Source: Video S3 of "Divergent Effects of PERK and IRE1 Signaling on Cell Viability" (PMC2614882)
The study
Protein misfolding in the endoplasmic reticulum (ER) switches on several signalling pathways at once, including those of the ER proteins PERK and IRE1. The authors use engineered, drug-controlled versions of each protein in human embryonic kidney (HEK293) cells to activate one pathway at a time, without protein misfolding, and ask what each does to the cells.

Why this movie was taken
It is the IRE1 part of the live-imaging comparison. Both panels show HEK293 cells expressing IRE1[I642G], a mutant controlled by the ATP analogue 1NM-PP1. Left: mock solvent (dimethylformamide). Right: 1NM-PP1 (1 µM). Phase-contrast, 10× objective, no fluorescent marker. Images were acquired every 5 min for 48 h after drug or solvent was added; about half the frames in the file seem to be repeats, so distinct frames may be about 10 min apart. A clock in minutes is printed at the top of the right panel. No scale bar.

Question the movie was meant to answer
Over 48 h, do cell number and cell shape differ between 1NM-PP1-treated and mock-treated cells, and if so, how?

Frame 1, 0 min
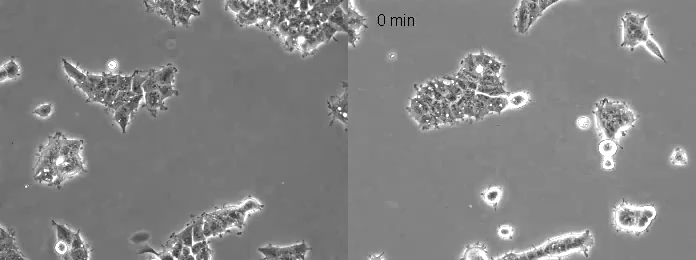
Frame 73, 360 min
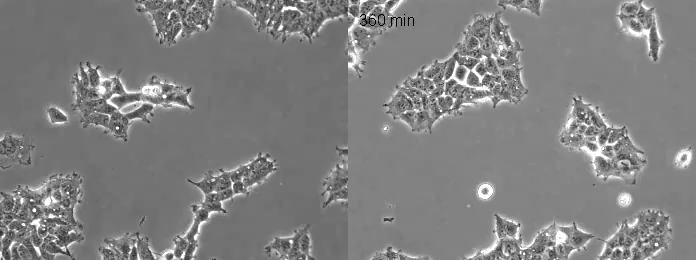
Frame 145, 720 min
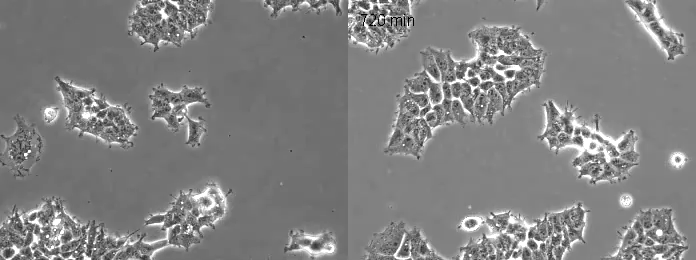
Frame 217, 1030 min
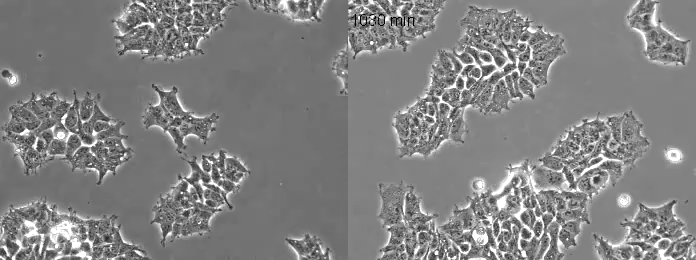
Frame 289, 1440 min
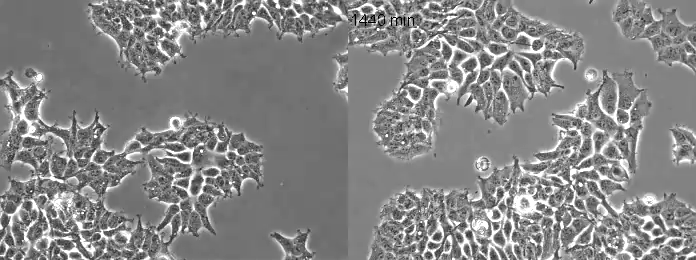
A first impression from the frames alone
The mock death patch may trace back to a bright focus present at the start. The notes date heavy blebbing in the mock colony from about 2180 min and consider overcrowding. In the close-ups, however, the small left island already carries bright refractile bodies at 0 min. A bright focus stays with it as it fuses into the lower colony by about 325-360 min. It looks larger by about 1000-1080 min, and bright material is seen in the same region at 1440, 1640 and 1990 min, before the sheet tears there at 2510-2860. Identity across intervals is not certain. If it is continuous, the patch grew from a sparse-stage defect, such as a dead clump or a poorly attached pile, which later weakened adhesion. That would make overcrowding, and protection by IRE1 in the other dish, less necessary explanations.

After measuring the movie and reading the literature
Control-dish death patch only partly began as debris
In one control field, a bright clump present from the start can be followed for most of the movie into the late patch of blebbing cells, but the sudden outbreak and the tear began among cells next to it, and whether the clump helped cause them is untested.

The test that would decide the reader's idea, whether late patches and tears fall on early debris more often than on equally dense clean regions, cannot be run: there is one mock field, one fully visible patch, one tear and no death marker. What can be tested is ancestry.

The small left island does carry a bright body at 0 min. It travels with the island, fuses into the lower colony and becomes a granular, blebby cluster. Of the cluster's points at frame 441, 91% trace to the focus at frame 289, against 4% for random colony points. So 1 of 1 focus is continuous to about 36 h, which the reader could not establish.

The sharp outbreak starts elsewhere. At frames 449-475 cells beside a hole above the old focus round up and bleb. None of 50 outbreak points traces to the focus, in four of four flow computations; 54-75% of 48 points in the lower patch do, against 3% by chance. The separately followed upper body served as a control: the finest flow recovered it within about 6 px, the coarser ones drifted up to 20 px. The patch is therefore a merger of old material with a new zone. A second old body lies about two cell widths from the first rounding cell.

The final tear opens at the patch's right upper margin; none of 111 sampled points has ancestry from the focus.

Some evidence goes the other way. Brightness and small holes near the focus were already increasing before the outbreak. The jump from 0.20 to 0.37 is partly my measuring disc moving to the new patch. The outbreak is close to both old bodies, a closeness that only a few percent of the colony shares at the stricter brightness level. Different ancestry does not exclude an effect on neighbours.

Elsewhere, 0 of 3 comparison fields showed such debris expanding: the drug dish of S3, and the S1 and S2 mock dishes. None is density-matched. A second patch at the top edge arose where cells had looked clean, but the edge hides its history. Crowding alone fits poorly, on a rough density measure.

Seen: continuity, merger, separate lineage of outbreak and tear. Untested: death, adhesion and cause. The paper does not describe the patch in the text read, and none of its four figures shows the IRE1[I642G] mock dish. Nearest is corpse-contact death of neurons (PMC3312890). The useful caution is narrow: this patch, in one field, is not evidence that IRE1 protects cells, nor evidence against it.

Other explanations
1. Seed model (the reader's): the early defect enlarges and weakens adhesion until the sheet tears. About 15%. For: continuity; small holes and rising brightness beside the focus at 410-452. Against: outbreak and tear are off its lineage; 0 of 3 comparison foci expanded.
2. Debris affects neighbours (bystander death or local loss of adhesion near either old body). About 15%. Different lineage does not exclude this. For: the outbreak lies between the two bodies, about 23 px from one. Against: the focus was in contact with cells for over 30 h first, and the drug-dish focus did not grow (0.18 at frames 217-240, 0.17 at the end). No test possible here.
3. Crowding alone. About 8%. For: the outbreak site is at the 84th-89th percentile of a blob-count density just before onset. Against: it was at the 46th at frame 401 and 68th at 425; other spots reach the 98th without a patch; the drug dish is at least as dense (median 6.06 against 5.24 at frame 449). The counter is rough near debris and was not validated by hand.
4. Artefact. Under 2%. Jitter of 1-3 px and compression blocks exist but cannot make the patch.
Whether IRE1 activity protects cannot be judged from one field per arm.

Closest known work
Nearest, PMC3312890 (opened): neurons touching free-floating corpses die, 21 of 26, most within 4 h; no contact-induced death was detected in glia. Same: time-lapse of cells meeting corpses. Differs: neurons, fast, counted; here one HEK293 focus rode in contact for over 30 h, and causation is untested. What is left as new is only one descriptive case in a HEK293 control sheet.
PMC11947162 (passages opened): ferroptosis spreads between contacting cells, with HEK293 among the lines used. Differs: induced death, with markers.
PMC12571905 (passages opened): crowding triggers live-cell extrusion, selecting low-energy cells. Differs: single-cell extrusion from epithelium.
PMC13621968 (abstract only): starvation causes a wave of extrusion.
Searches 28-31, 36 and 37 returned no paper on early debris predicting late tears in HEK293 sheets; only open papers' titles and abstracts were searched.

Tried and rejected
First flow run on the upper bright body: drifted off after about frame 249, a failed positive control; the late lineage was therefore recomputed three ways with that body as control, passed by the finest flow and only roughly by the other two. Backward peak tracking of that body before about 289 jumped to another object. Forward flow of the early focus alone: spread grew to about 10 px. Forward-backward error of 0.1 px: tests inversion, not truth. Claim that the patch at 465 came from outside the image: edge effect, not used. Raw frame differencing to count repeats: dominated by jitter and recompression. Brightness as a death measure: phase halos also saturate. LoG density: background hits, used only as rough ranking. The disc-brightness step as proof against gradual growth: weakened, because the disc moves at frames 460-473.

